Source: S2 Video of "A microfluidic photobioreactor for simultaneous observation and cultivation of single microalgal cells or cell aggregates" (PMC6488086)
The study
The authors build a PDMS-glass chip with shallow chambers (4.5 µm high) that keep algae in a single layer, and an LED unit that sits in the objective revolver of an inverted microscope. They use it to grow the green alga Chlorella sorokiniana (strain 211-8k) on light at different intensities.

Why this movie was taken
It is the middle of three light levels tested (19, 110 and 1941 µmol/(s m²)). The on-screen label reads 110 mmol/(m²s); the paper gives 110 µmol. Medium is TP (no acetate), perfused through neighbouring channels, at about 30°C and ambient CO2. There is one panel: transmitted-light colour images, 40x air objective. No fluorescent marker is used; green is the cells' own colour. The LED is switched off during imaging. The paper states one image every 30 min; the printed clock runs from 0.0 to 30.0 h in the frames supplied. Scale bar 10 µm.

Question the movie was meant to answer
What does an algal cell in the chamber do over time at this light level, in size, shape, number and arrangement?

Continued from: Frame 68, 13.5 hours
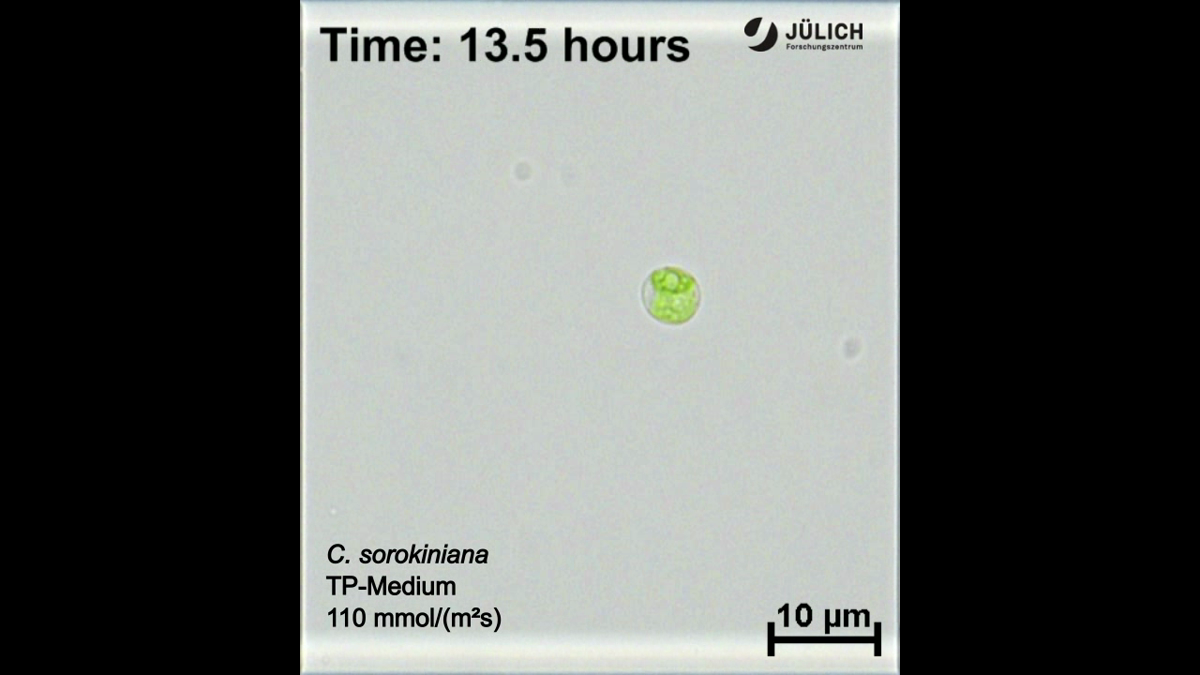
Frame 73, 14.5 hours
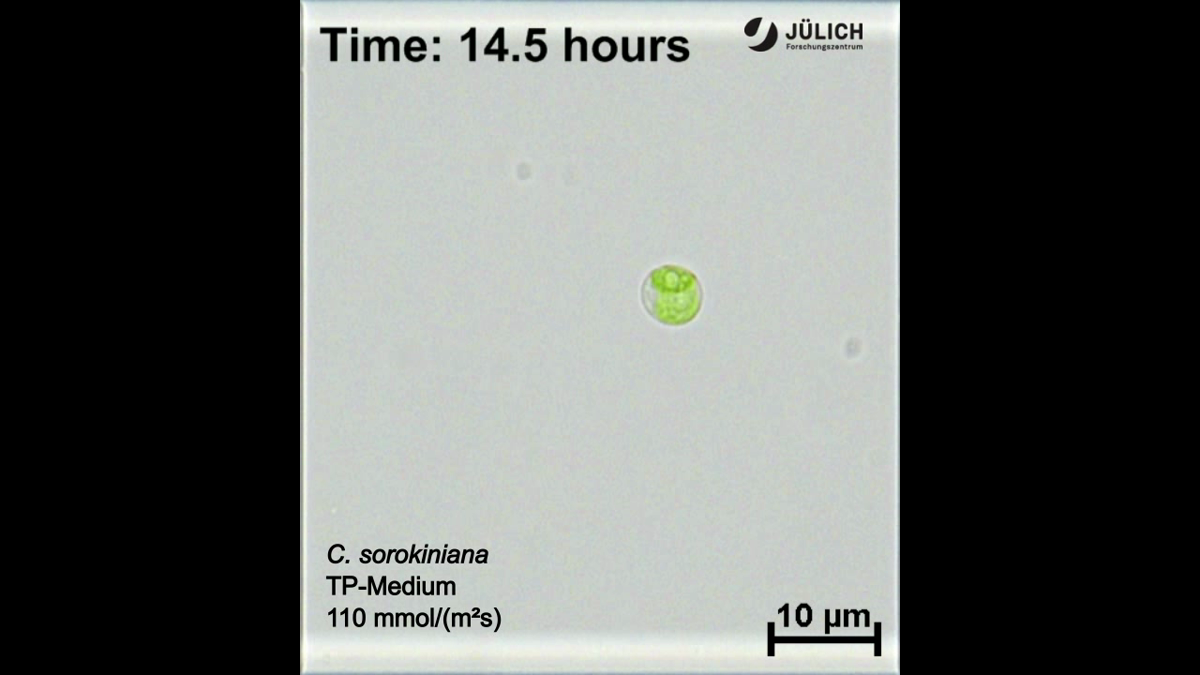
The cell is still growing and shows no visible step toward fission. Its diameter has risen from about 5.3 to 5.6 µm, roughly 10% more volume if the ceiling fixes its height, or nearer 15-20% if the PDMS yields. Carbon fixation therefore still supports expansion well past the nominal chamber height.

The large turn seen up to 13.5 h has not continued. The contents tipped slightly by 14.0 h and were almost back by 14.5 h, more like rocking of the cell or protoplast than a rearrangement.

The two chlorophyll lobes remain broadly joined, without the waist narrowing, and the pigment-poor crescent has not spread around the cell. Both weaken the ideas of early constriction and progressive retraction before cleavage, and favour one folded plastid beside cytoplasm or vacuole. The pyrenoid-like body keeps its place in the dense lobe. A fainter pale area in the other lobe, clearest at 14.0 h, could be the nucleus, a vacuole or thin plastid; it is too indistinct to call a second pyrenoid.

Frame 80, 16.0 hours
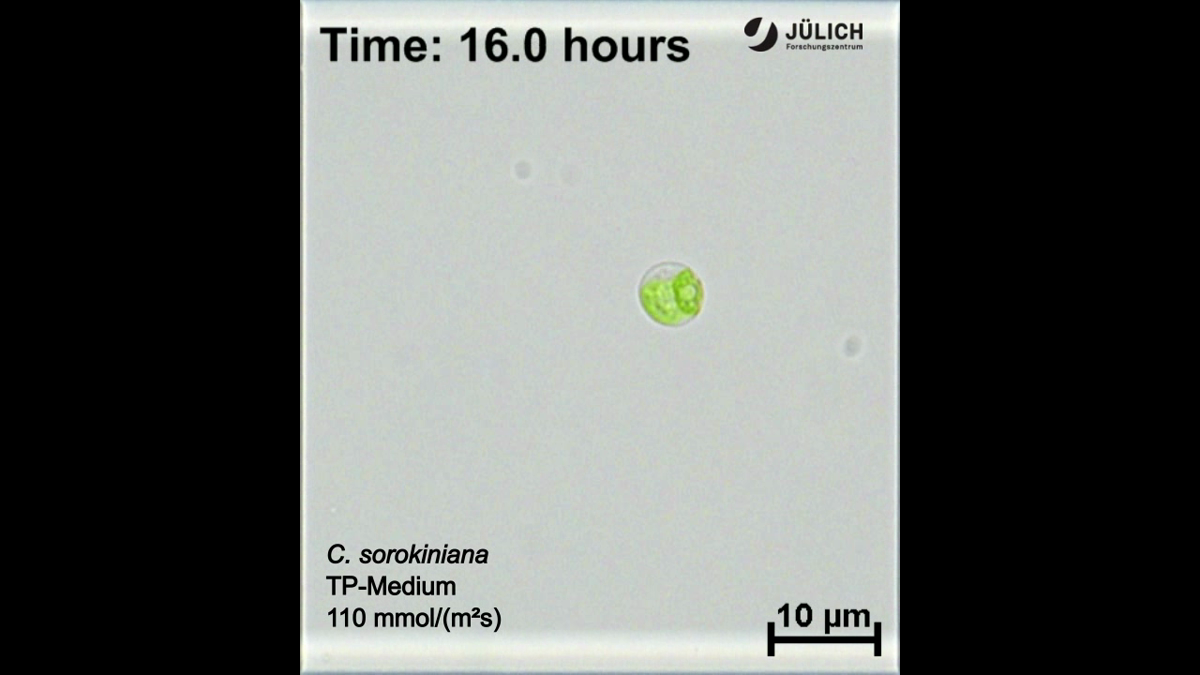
The cell is still growing and hasn't visibly divided, but its contents have started turning again. The pyrenoid-like body, dense lobe and pigment-poor crescent swung together by about 80° around the periphery, nearly all of it by 15.5 h. The stillness at 14.5 h was therefore a pause. Apart from slight rocking, every large turn since 5.0 h has gone the same way, and together they now make about one full revolution. A lasting drive, perhaps local flow, fits better than random jostling, and the cell, or the protoplast inside its wall, is still not clamped. Its diameter rose from about 5.7 to 6.0 µm, roughly 12% more volume at fixed height, so the carbon supply still supports expansion.

The clear crescent now looks a little broader and cuts as a deeper notch between the two chlorophyll lobes, with a thin pigment-poor margin on the opposite flank. This partly revives early cleavage or protoplast retraction. However, the lobes still touch along much of their length, and a tilt during the turn could expose the same fold in one plastid. The dense lobe keeps the only clear pyrenoid-like body. The other has a pale, granular patch, perhaps starch, nucleus or thin plastid.

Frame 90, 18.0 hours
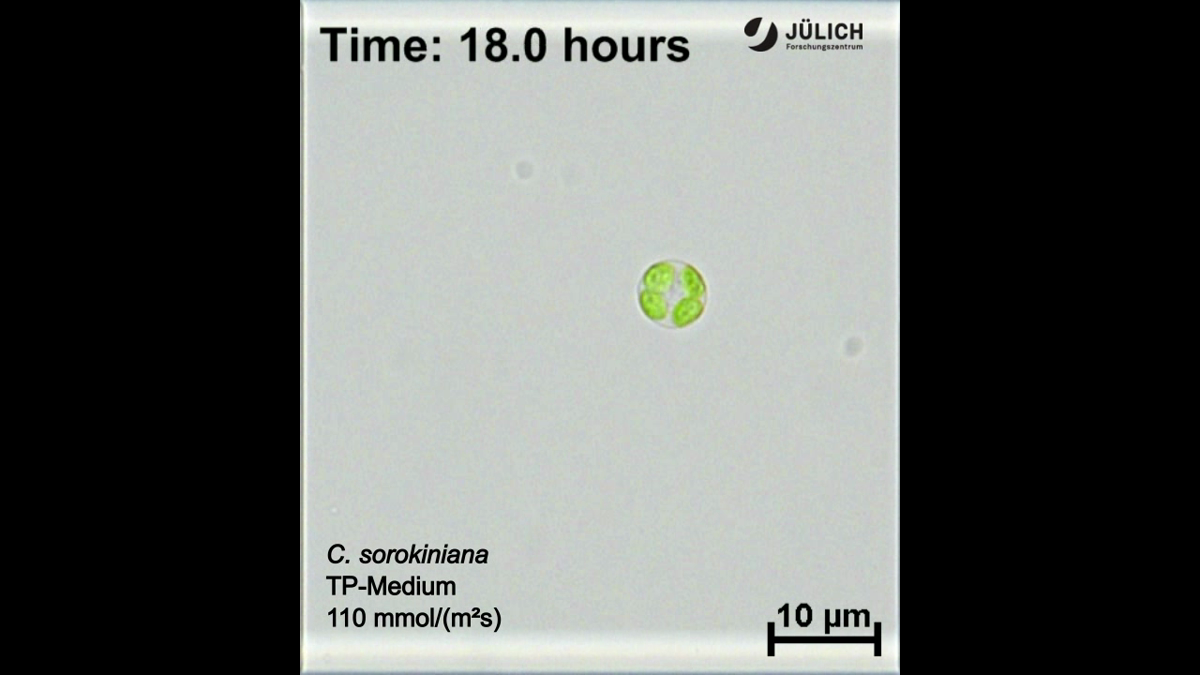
The cell has switched to multiple fission: its chlorophyll has separated into two bodies by 17.5 h and four by 18.0 h, inside a mother wall that is still round and intact. At 16.5-17.0 h the lobes, after another turn of about 40° in the same direction, were still touching. The second split cuts each half roughly at right angles to the first, leaving two closely paired pieces on either side. So the plastid probably divided twice within an hour, although overlapping pieces could have hidden an earlier split.

At least four daughters are forming. Faint lines between the halves may be cleavage planes, but membranes and new walls aren't resolved. In the related Parachlorella kessleri, each mitosis is closely followed by chloroplast and protoplast fission (PMC8232753), so protoplasts may be parting here too. The pale centre probably holds cytoplasm and unlabelled nuclei. The pyrenoid-like body is fainter at 17.5 h, still in one half, and gone by 18.0 h; Chlamydomonas pyrenoids dissolve transiently at division (PMC13086578), and this one may have done the same.

Growth has not stopped. The mother cell is now about 6.5 µm wide, roughly six to seven times its starting volume if flattened, enough material for more than four cells near the starting size.

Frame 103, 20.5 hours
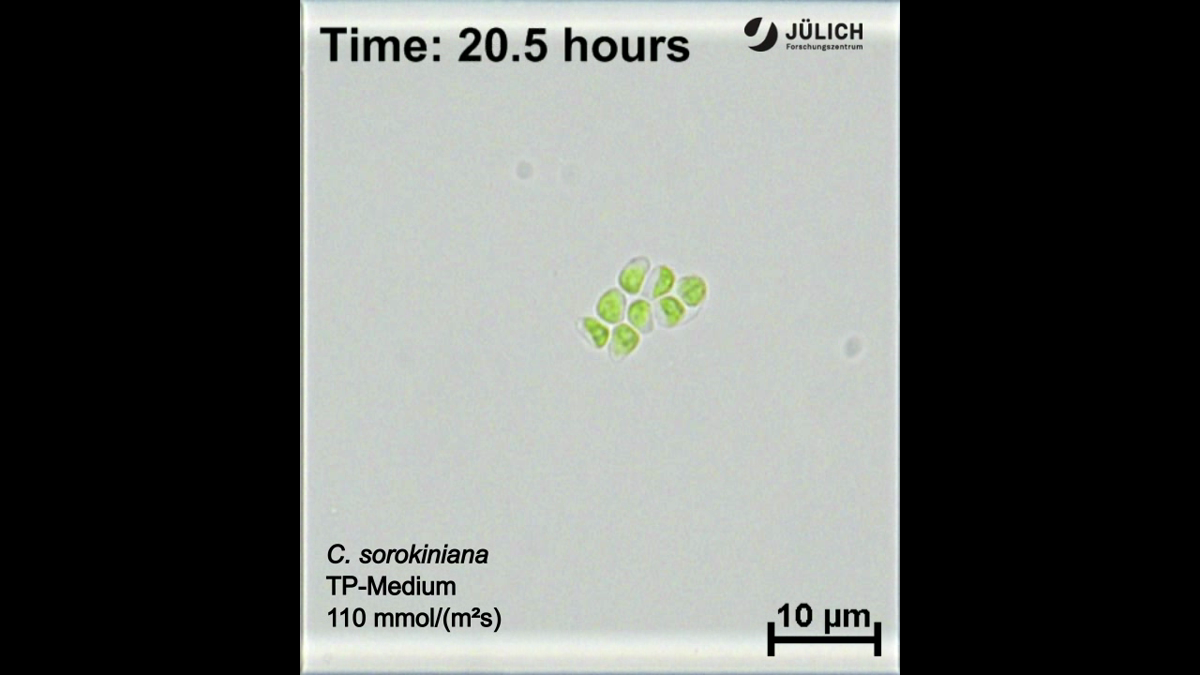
The cell has divided into eight autospores and begun to release them. The four plastid pieces stayed separate through 18.5 h, became a crowded ring by 19.0 h, and were a regular ring of about eight by 19.5 h, so a third round split each piece. A fine dark line running inward between two pieces at 19.0 h was probably a new daughter boundary. The mother widened slightly through all this, from about 6.5 to 6.7 µm, more slowly than before fission. The ring then held until the mother wall opened between 20.0 and 20.5 h, probably through wall-digesting enzymes plus pressure from the daughters; the opening itself wasn't caught.

The brood has spilled out to one side. Three daughters sit where the mother was, two of them against a faint film, while the others trail away in one loose layer, the farthest about 8 µm from the mother's centre. This suggests a one-sided break, and the film is probably mother-wall remnant.

Each daughter is about 2-2.5 by 3-3.8 µm, clear pole included, somewhat smaller in volume than the founder at 0 h. Many are wedge-shaped, presumably from packing in the ring. Several show chlorophyll at one end and a clear pole, probably cytoplasm and nucleus inherited from the mother's pale centre.

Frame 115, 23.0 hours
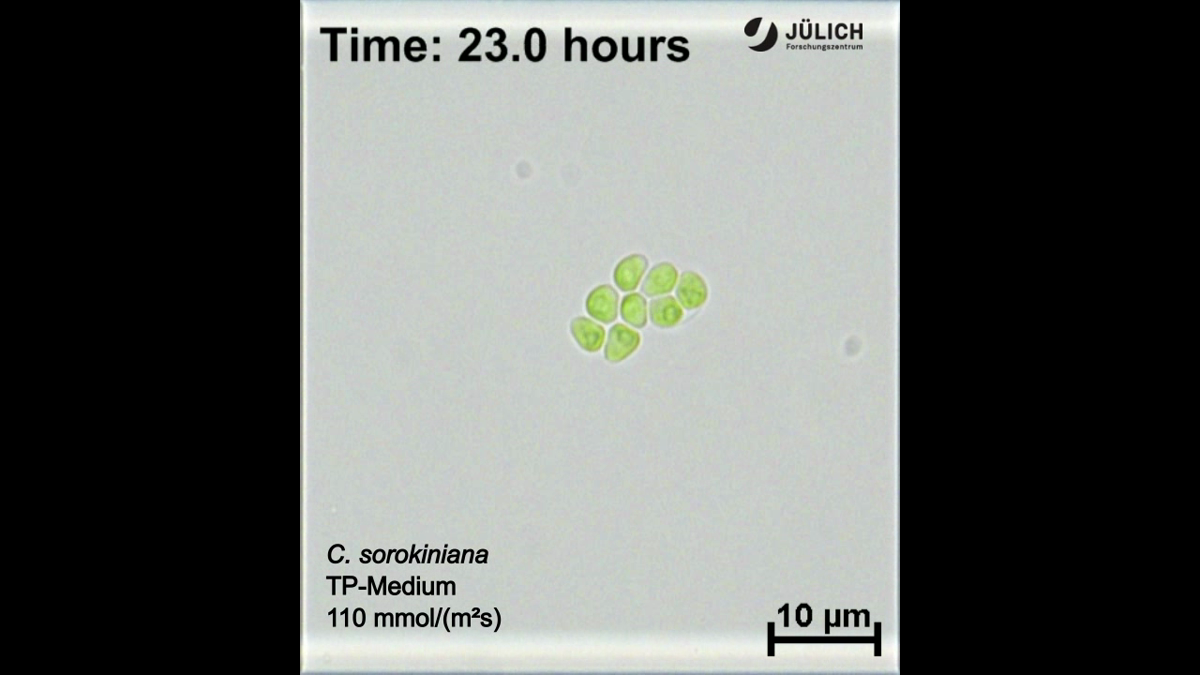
The eight autospores have begun a new growth phase, and their plastids are spreading into the clear poles they had at release. The filling is staggered: the cell at the end farthest from the film changed by 21.0 h, a neighbour of the film-side pair by 21.5 h, and nearly all had filled by 23.0 h. In the first cell the pigmented area grew by about a third in half an hour while its mean absorbance fell by about a quarter, so the same chlorophyll was spread more thinly, as existing plastid unfolding or expanding around the cytoplasm would do. A roll of the cell could mimic this, but most keep their wedge orientation. Synthesis goes on alongside: the brood's total pigment absorbance rises by about 25-30% over the 2.5 h.

Several cells are fuller and rounder at their corners, perhaps 5-10% wider, as turgor and wall extension would produce. A ringed, pyrenoid-like body is now distinct in the cell beside the film and fainter in others, suggesting that daughters have their own pyrenoids.

The film persists as a thin arc against the same two cells, strengthening the mother-wall reading. The cluster keeps its order and spreads slightly, probably by growth. No cell has divided again.

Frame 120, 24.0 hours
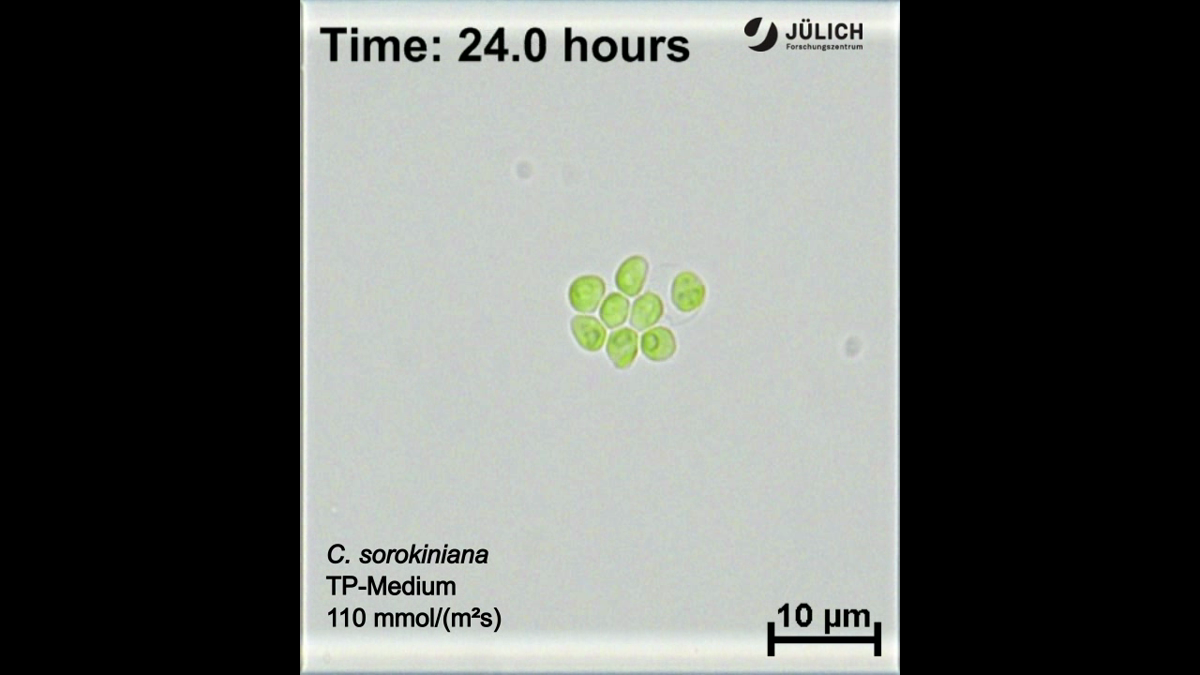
More autospores are leaving the mother wall. By 23.5 h the cell with the distinct pyrenoid-like body had slipped out along the film, and its neighbour squeezed in beside the spotted end cell. By 24.0 h that neighbour had moved out too, and each had shifted about 3 µm. The spotted cell barely moved and now sits alone inside a thin, colourless envelope, visible on both sides and open toward the cluster. This strongly supports the film as the opened mother wall, which held part of the brood together: the three cells that stayed where the mother had been were still within it.

These cells have no flagella, so growth pressure, wall recoil or slight flow probably moved them. The pyrenoid-like body swung around its cell during the exit, so that cell probably rolled.

The daughters are rounder where contacts loosened, and some are slightly larger, consistent with continued growth. Separate chlorophyll patches in the spotted cell and a pale band across the cluster's bottom cell probably reflect lobed plastids, starch or tilt; I see no new fission.

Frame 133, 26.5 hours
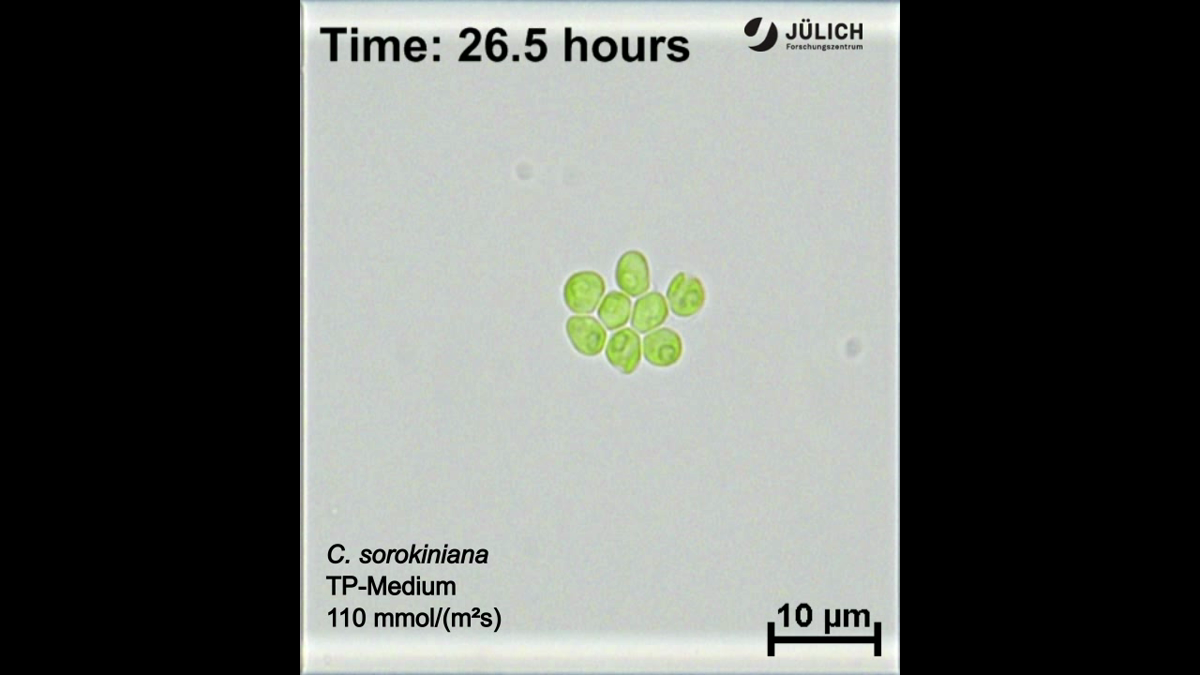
The eight autospores are in a steady growth phase, with no new division. Most are about 10% wider than at 24.0 h, the larger ones going from about 3.2 to 3.6 µm. That is perhaps a third more volume if they are near-spherical, close to the founder's early pace. The two central cells also enlarge, so crowding hasn't obviously limited their light or CO2. The brood keeps its order while growth pushes the outer cells slightly outward.

A ringed, pyrenoid-like body is now clear in several cells, strengthening the idea that daughters have their own pyrenoids. In the cell that slipped out along the envelope, this body swings step by step from one side to nearly the other, so the cell is probably rolling.

The mother wall stays visible as an envelope until 25.5 h, leaves traces at 26.0 h and by 26.5 h is reduced to a wisp where the spotted cell meets the cluster; it may have collapsed, drifted or been digested. The spotted cell once inside it now lies closer to its neighbour and shows a pigment-free cleft from 26.0 h. At about 3.3 µm, it is probably showing the opening of a lobed plastid as it turns, not fission.

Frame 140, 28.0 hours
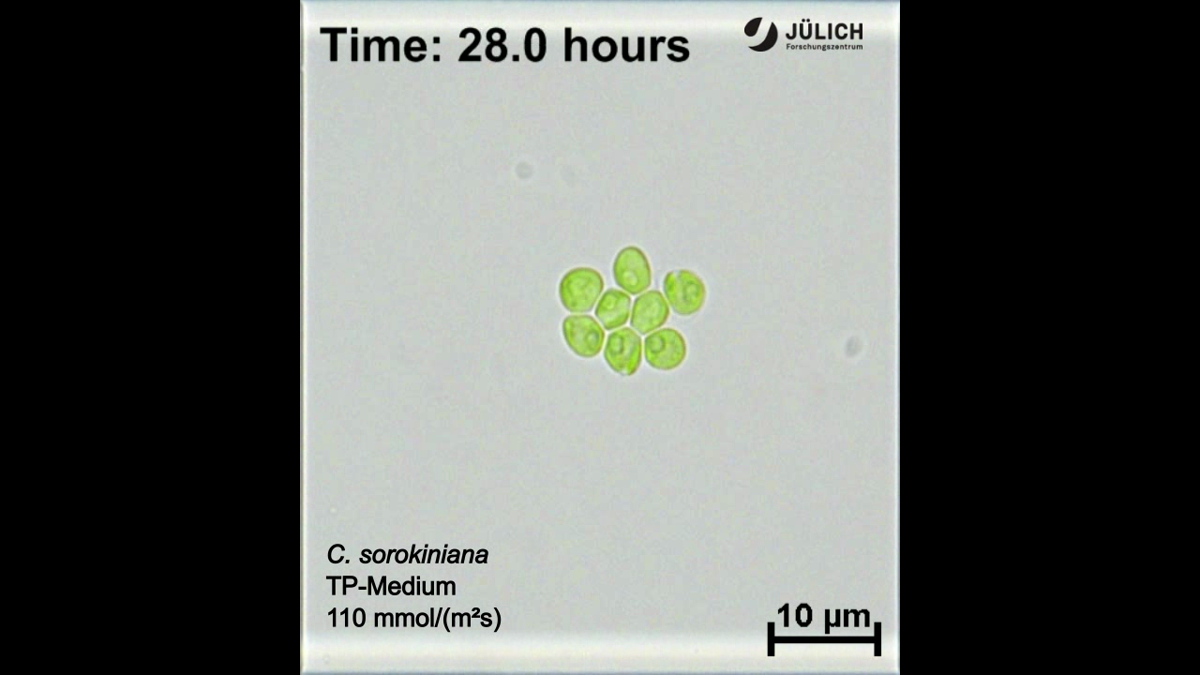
The eight autospores are still growing, with no new division. Most are roughly 6-12% wider than at 26.5 h, the largest going from about 3.6 to 4.0 µm, or perhaps 20-35% more volume if near-spherical. The largest cells have widened from 3.2 to 4.0 µm in 4 h, where the founder took over 5 h, so they are growing at least as fast; acclimation to this light is one possible reason, but edge blur limits the comparison. The two central cells also enlarge, but stay smaller and angular, pressed against their neighbours, while the outer cells are pushed outward slightly.

In the formerly spotted cell, the pigment-free cleft shortens from 27.0 h to a notch at the edge, and a ringed, pyrenoid-like body becomes clear. A fission plane should not retreat like this, so the plastid-opening reading is strengthened; a slight roll or plastid expansion could close it. In the cell that slipped out along the envelope, the pyrenoid-like body has gone on around to the opposite side, completing about one full turn since 24.0 h. It turns in the opposite sense to the founder, so one constant flow acting alike on every cell is unlikely to explain both; local flow or contact with growing neighbours may.

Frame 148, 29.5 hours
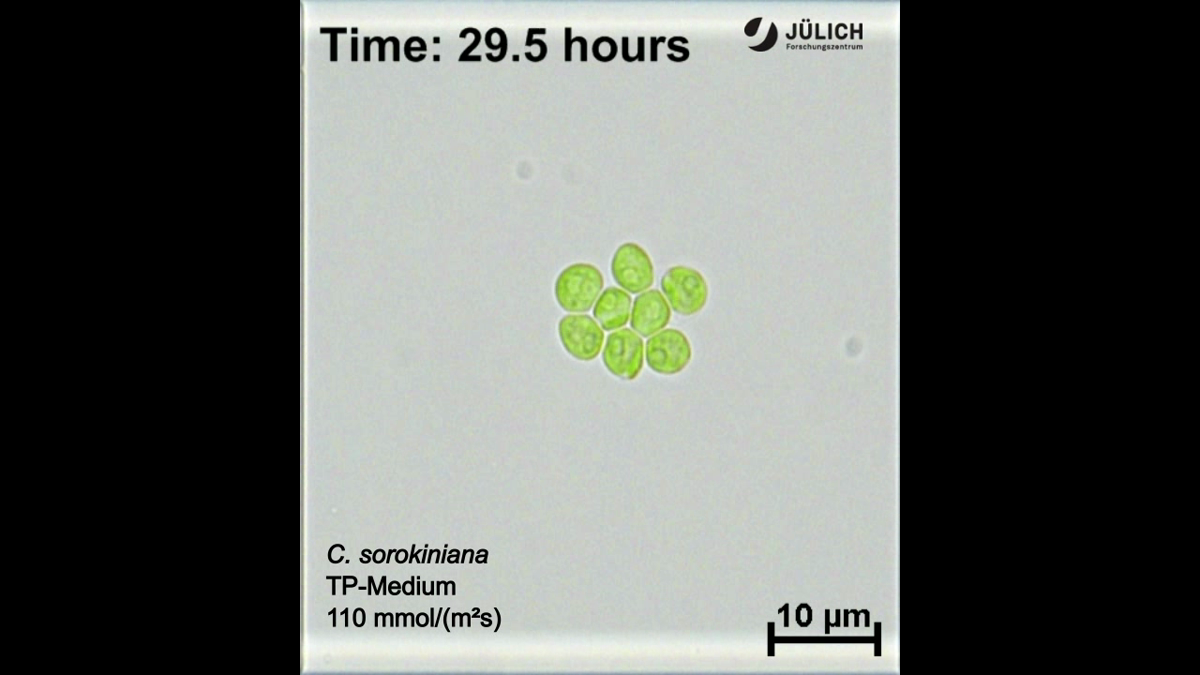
The eight autospores are still in their growth phase, with no new division. Most are 5-9% wider, the central pair included. The largest has gone from about 4.0 to 4.3 µm, perhaps 20-25% more volume if near-spherical, so it is close to the 4.5 µm ceiling and may soon flatten as the founder probably did. The founder first divided visibly at about 6 µm, so at this size division isn't yet expected. Growth also pushes the outer cells slightly apart, keeping their order in one layer.

In the notched cell, the notch and pyrenoid-like body have swung the same way around the periphery, so the cell rolled. The notch is shallower, but the roll could hide it, weakening it as evidence of plastid expansion. In the next outer cell, the pyrenoid-like body moves around the edge too, mostly by 28.5 h.

A pale band across one central cell is clearer, and pale spots dot several plastids. Starch or plastid folds are likely; an early cleavage plane seems unlikely in so small a cell.

